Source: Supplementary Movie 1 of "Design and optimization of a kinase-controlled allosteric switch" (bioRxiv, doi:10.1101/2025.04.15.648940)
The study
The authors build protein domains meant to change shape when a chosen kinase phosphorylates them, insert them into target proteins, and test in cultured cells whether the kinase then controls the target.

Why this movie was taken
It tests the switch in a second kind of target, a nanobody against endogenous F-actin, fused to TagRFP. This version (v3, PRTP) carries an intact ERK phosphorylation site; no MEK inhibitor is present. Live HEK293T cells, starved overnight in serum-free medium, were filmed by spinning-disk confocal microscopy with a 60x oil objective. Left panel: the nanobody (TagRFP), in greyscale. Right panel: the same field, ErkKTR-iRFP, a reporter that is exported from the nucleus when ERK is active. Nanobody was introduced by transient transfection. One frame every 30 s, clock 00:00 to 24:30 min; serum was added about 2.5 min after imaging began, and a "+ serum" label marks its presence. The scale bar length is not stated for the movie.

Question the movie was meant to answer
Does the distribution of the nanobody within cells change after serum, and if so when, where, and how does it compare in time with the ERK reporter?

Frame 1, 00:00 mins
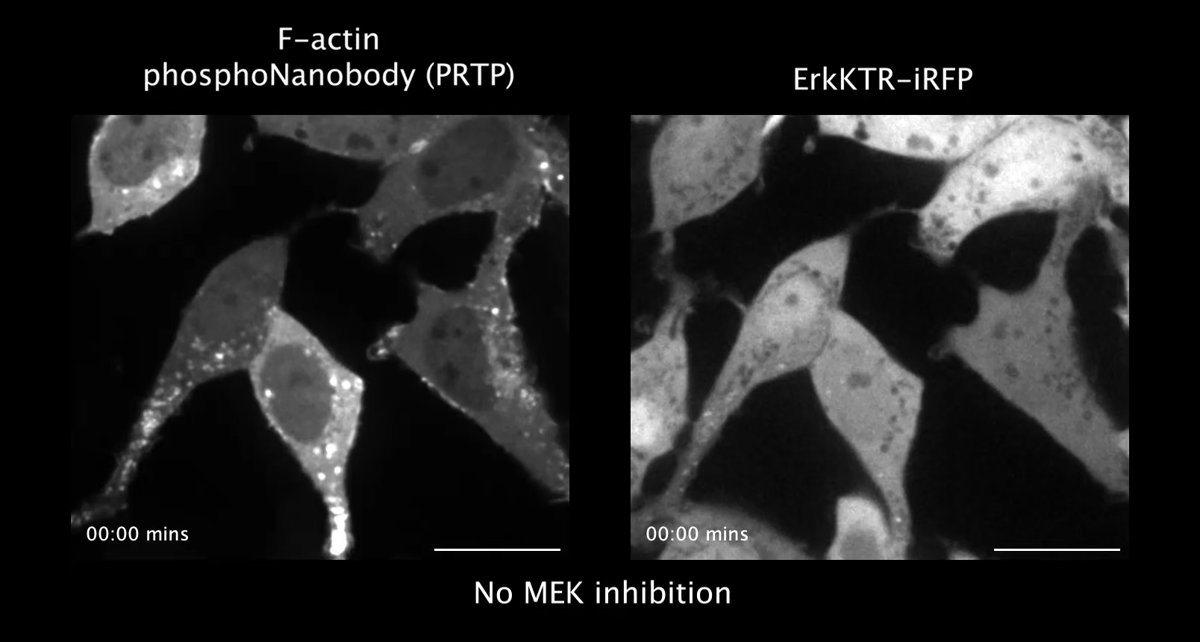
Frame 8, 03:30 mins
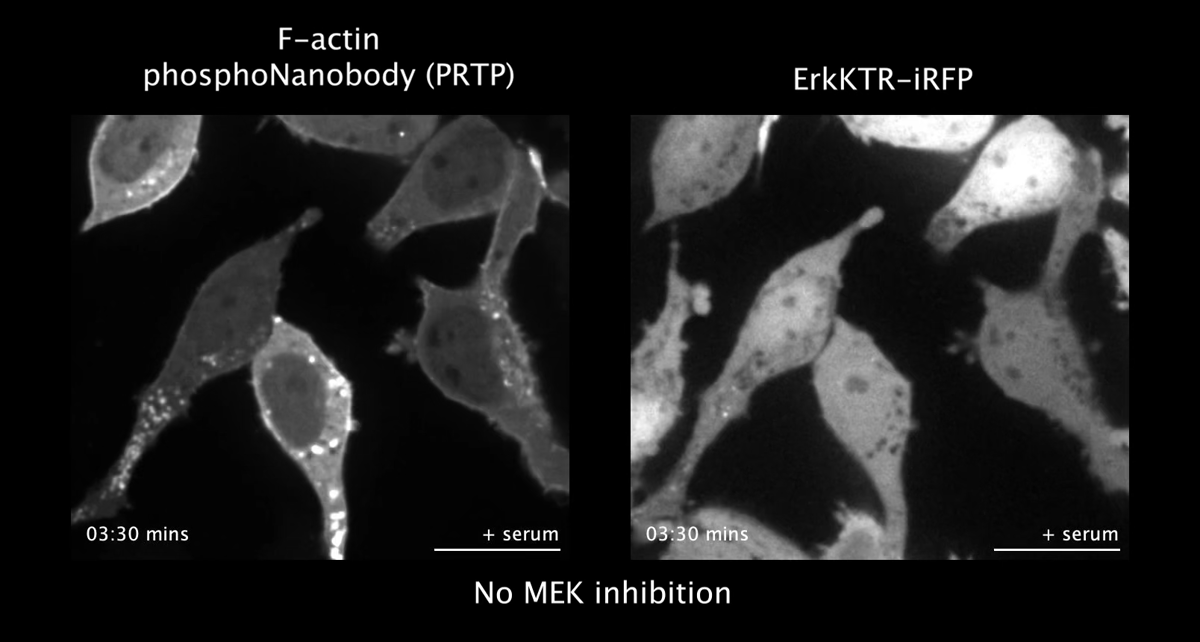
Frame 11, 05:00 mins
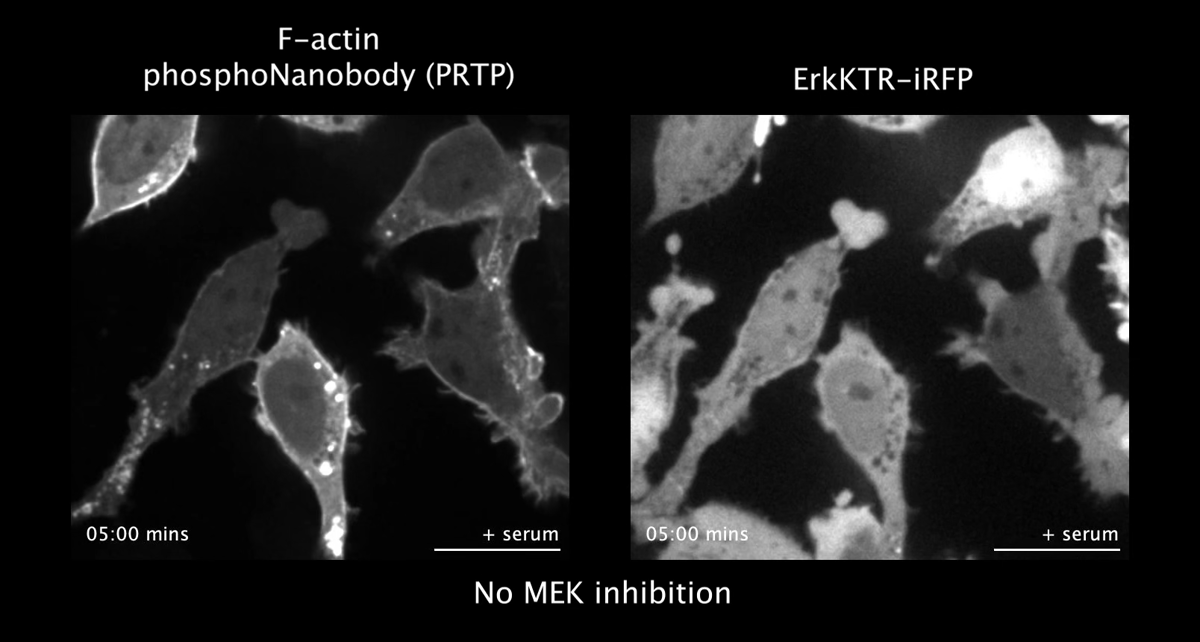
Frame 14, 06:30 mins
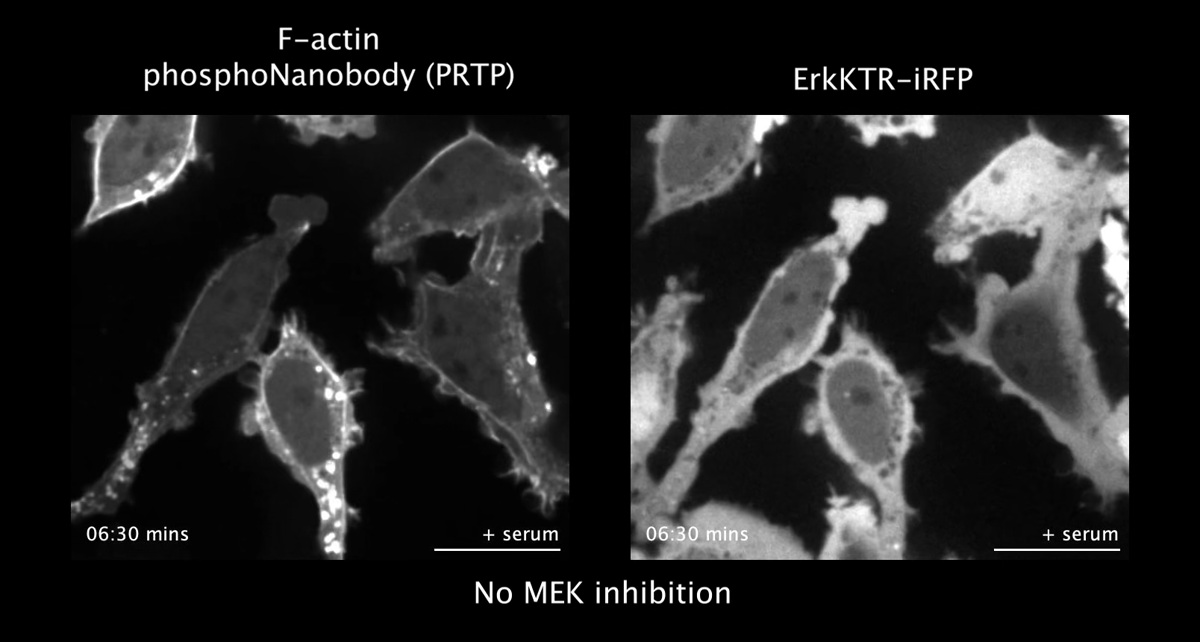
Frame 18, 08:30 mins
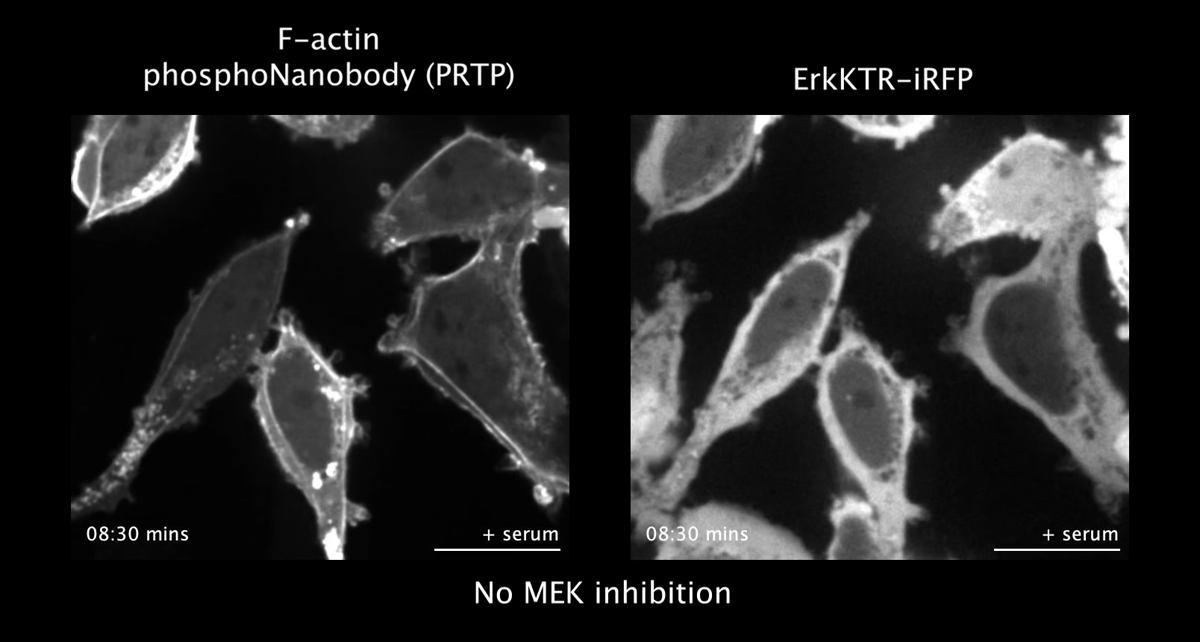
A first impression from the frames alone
Nanobody rims appear before nuclear KTR visibly falls. Frames: the upper-left rim exceeds its cytosol by 03:30 while nuclear KTR first falls near 05:00. The right-hand cell shows rims by 03:30 and nuclear loss from 04:30. KTR at the same edges shows no rim, so path length is a poor explanation. Inference: either cytoplasmic ERK modifies the switch before a nucleocytoplasmic reporter can move, or serum-driven cortical F-actin assembly recruits nanobody independently of ERK. The notes say the MEK-inhibited companion movie lacks comparable rims, which favours the first, but cell numbers are small.

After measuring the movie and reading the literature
Actin nanobody may respond slightly before ERK reporter
After serum, an ERK-switched actin-binding protein gathered at the cell edge 1-1.5 minutes before a standard ERK reporter left the nucleus in one clearly measurable cell of four; the paper's own averages over 31 cells already plot such a lead, part of which is a dip shared with the control conditions and of unknown cause.

What would settle the cause could not be tested here: there is no F-actin marker, no cytoplasmic ERK sensor, and no second uninhibited PRTP movie. What follows separates what is seen from what is inferred.

Seen. The lead is clean in 1 of 4 cells examined. On the corner cell's lower edge the nanobody peak rises from 150 at 02:30 to 169, 185 and 210 at 03:30, 04:00 and 04:30, while intensity 10-12 px inside stays at 137-148. The rim ratio goes from 1.15-1.21 to 1.79. KTR on that edge is flat at 0.92-0.96, and nuclear KTR first falls at 05:00, from 138 to 123. The lead is 1-1.5 min.

The spindle cell is suggestive but noisy; the central cell could not be measured. The right-hand cell goes against the finding: its rim predates serum, and although its ratio rises by 04:00, its absolute peak clearly exceeds baseline only at 05:00, after nuclear KTR fell at 04:30.

In the three control movies, 0 of 10 usable edges gain a clear early rim. Two PRAP edges drift up slightly (0.85 to 0.91; 1.04 to 1.12 later), and the control fields moved less and for a shorter time than this one, so shape change is not fully matched.

The source paper plots the lead without discussing it. In Fig 6J, over 31 cells, cytosolic nanobody declines from the first point while KTR is flat to about 90 s; the text calls the two 'closely matching'. All controls also dip over 150-180 s. Read by eye, the half-time lead is about 80 s raw, 25 s after subtracting PRTP+MEKi, and 65 s after subtracting PRAP, each with 10-20 s error. The dip's cause is unknown: nanobody signal already falls 3-11% in the 2 min before serum in this movie, so bleaching is a candidate alongside contraction.

Inferred. The remaining lead is what one would expect from a cytoplasmic switch compared with a nuclear-export reporter. Cytosolic ERK readouts precede nuclear ones in fibroblasts, though not in PC12 cells, and membrane ERK readouts are slower rather than faster. Recruitment of an already active pool by RhoA-driven cortical actin is possible on timing and is not excluded by PRAP or MEKi, but the one cell with a clean lead had no true rim before serum, which counts against it.

Verdict: real in one cell, already plotted in the paper, cause untested, mostly ordinary. The caution worth keeping is that the first 1-2 min of this readout should not be taken as ERK timing without an actin marker and a bleaching control.

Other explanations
A. Purely ERK-dependent: cytoplasmic ERK modifies the switch early and KTR lags. For: 0 of 10 usable control edges show a clear early rim; PRTP mean lies below controls from 60 s. Against: early confidence bands are close or touching; half-time lead shrinks on control subtraction; right-hand cell shows no absolute lead. 0.25.

B. Serum-driven cortical actin concentrates an already active pool. For: a rim before serum in the right-hand PRTP cell; contraction starts at serum; RhoA peaks within 1 min of LPA/EGF in HeLa; PRAP and MEKi would both remove an active pool, so do not exclude it. Against: the corner cell, the only clean lead, has no true rim before serum, nor does the spindle cell (about 1.0); a PRAP cell has a similar baseline ratio (1.16-1.25); no F-actin marker. 0.15.

C. Geometry of rounding. For: motion stays high in this movie to 06:30 (0.12-0.14) but decays in the controls (0.05-0.08), so the controls changed shape less and do not match it. Against: KTR at the same edge is flat while nanobody reaches 1.79. 0.07.

D. Faster plasma-membrane ERK. Against: pmEKAR4 responds later than cytosolic/nuclear EKAR4 (PC12, EGF). 0.03.

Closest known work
Nearest: the source paper's own Fig 6J (opened), which plots the lead in 31 cells.
PMC4023404 (opened by passages): NIH 3T3, PDGF; cytosolic EKAR peaks at 4-5 min, nuclear EKAR rises over about 20 min. Same: cytosol before nucleus. Differs: FRET, no actin output; cites no lag in PC12.
PMC7289600 (opened by passages): plasma-membrane EKAR4 slower than cytosolic/nuclear. Argues against membrane-first ERK.
PMC6302171 (opened by passages): LPA/EGF recruits CLIC4 to the HeLa membrane within about 1 min via RhoA and actin. Timing precedent, other protein.
PMC7426870 (opened by passages): parent light-switched actin nanobody; no kinase timing.
PMC11871455 (opened by passages): KTRs as time-integrated, minute-scale reporters.
Others seen as abstracts only. Left as new: only the note that the control dip shrinks the plotted lead.

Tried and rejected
First panel overlay had a wrong offset; corrected by cross-correlation. KTR-based masks failed on the central cell; nanobody masks used elsewhere. Two MEKi boxes (a check 'mid right edge', a check 'bottom cell R') are the same box and are counted once. The late KTR rim rise reflects nuclear exit in the inner band, not a KTR rim. PRAP top-left cell (1.16 -> 1.43) set aside: its KTR ratio also rises and the images show a thin perinuclear band beside a dim nucleus. Claim that rims before serum occur 'only in PRTP' dropped: one PRTP cell verified, and corner-cell and PRAP baseline ratios overlap. Claim that the control dip is serum-driven dropped: bleaching-like loss precedes serum (also PRAP+MEKi cytosol 227 -> 196 by 02:00). Upper-right cell excluded.

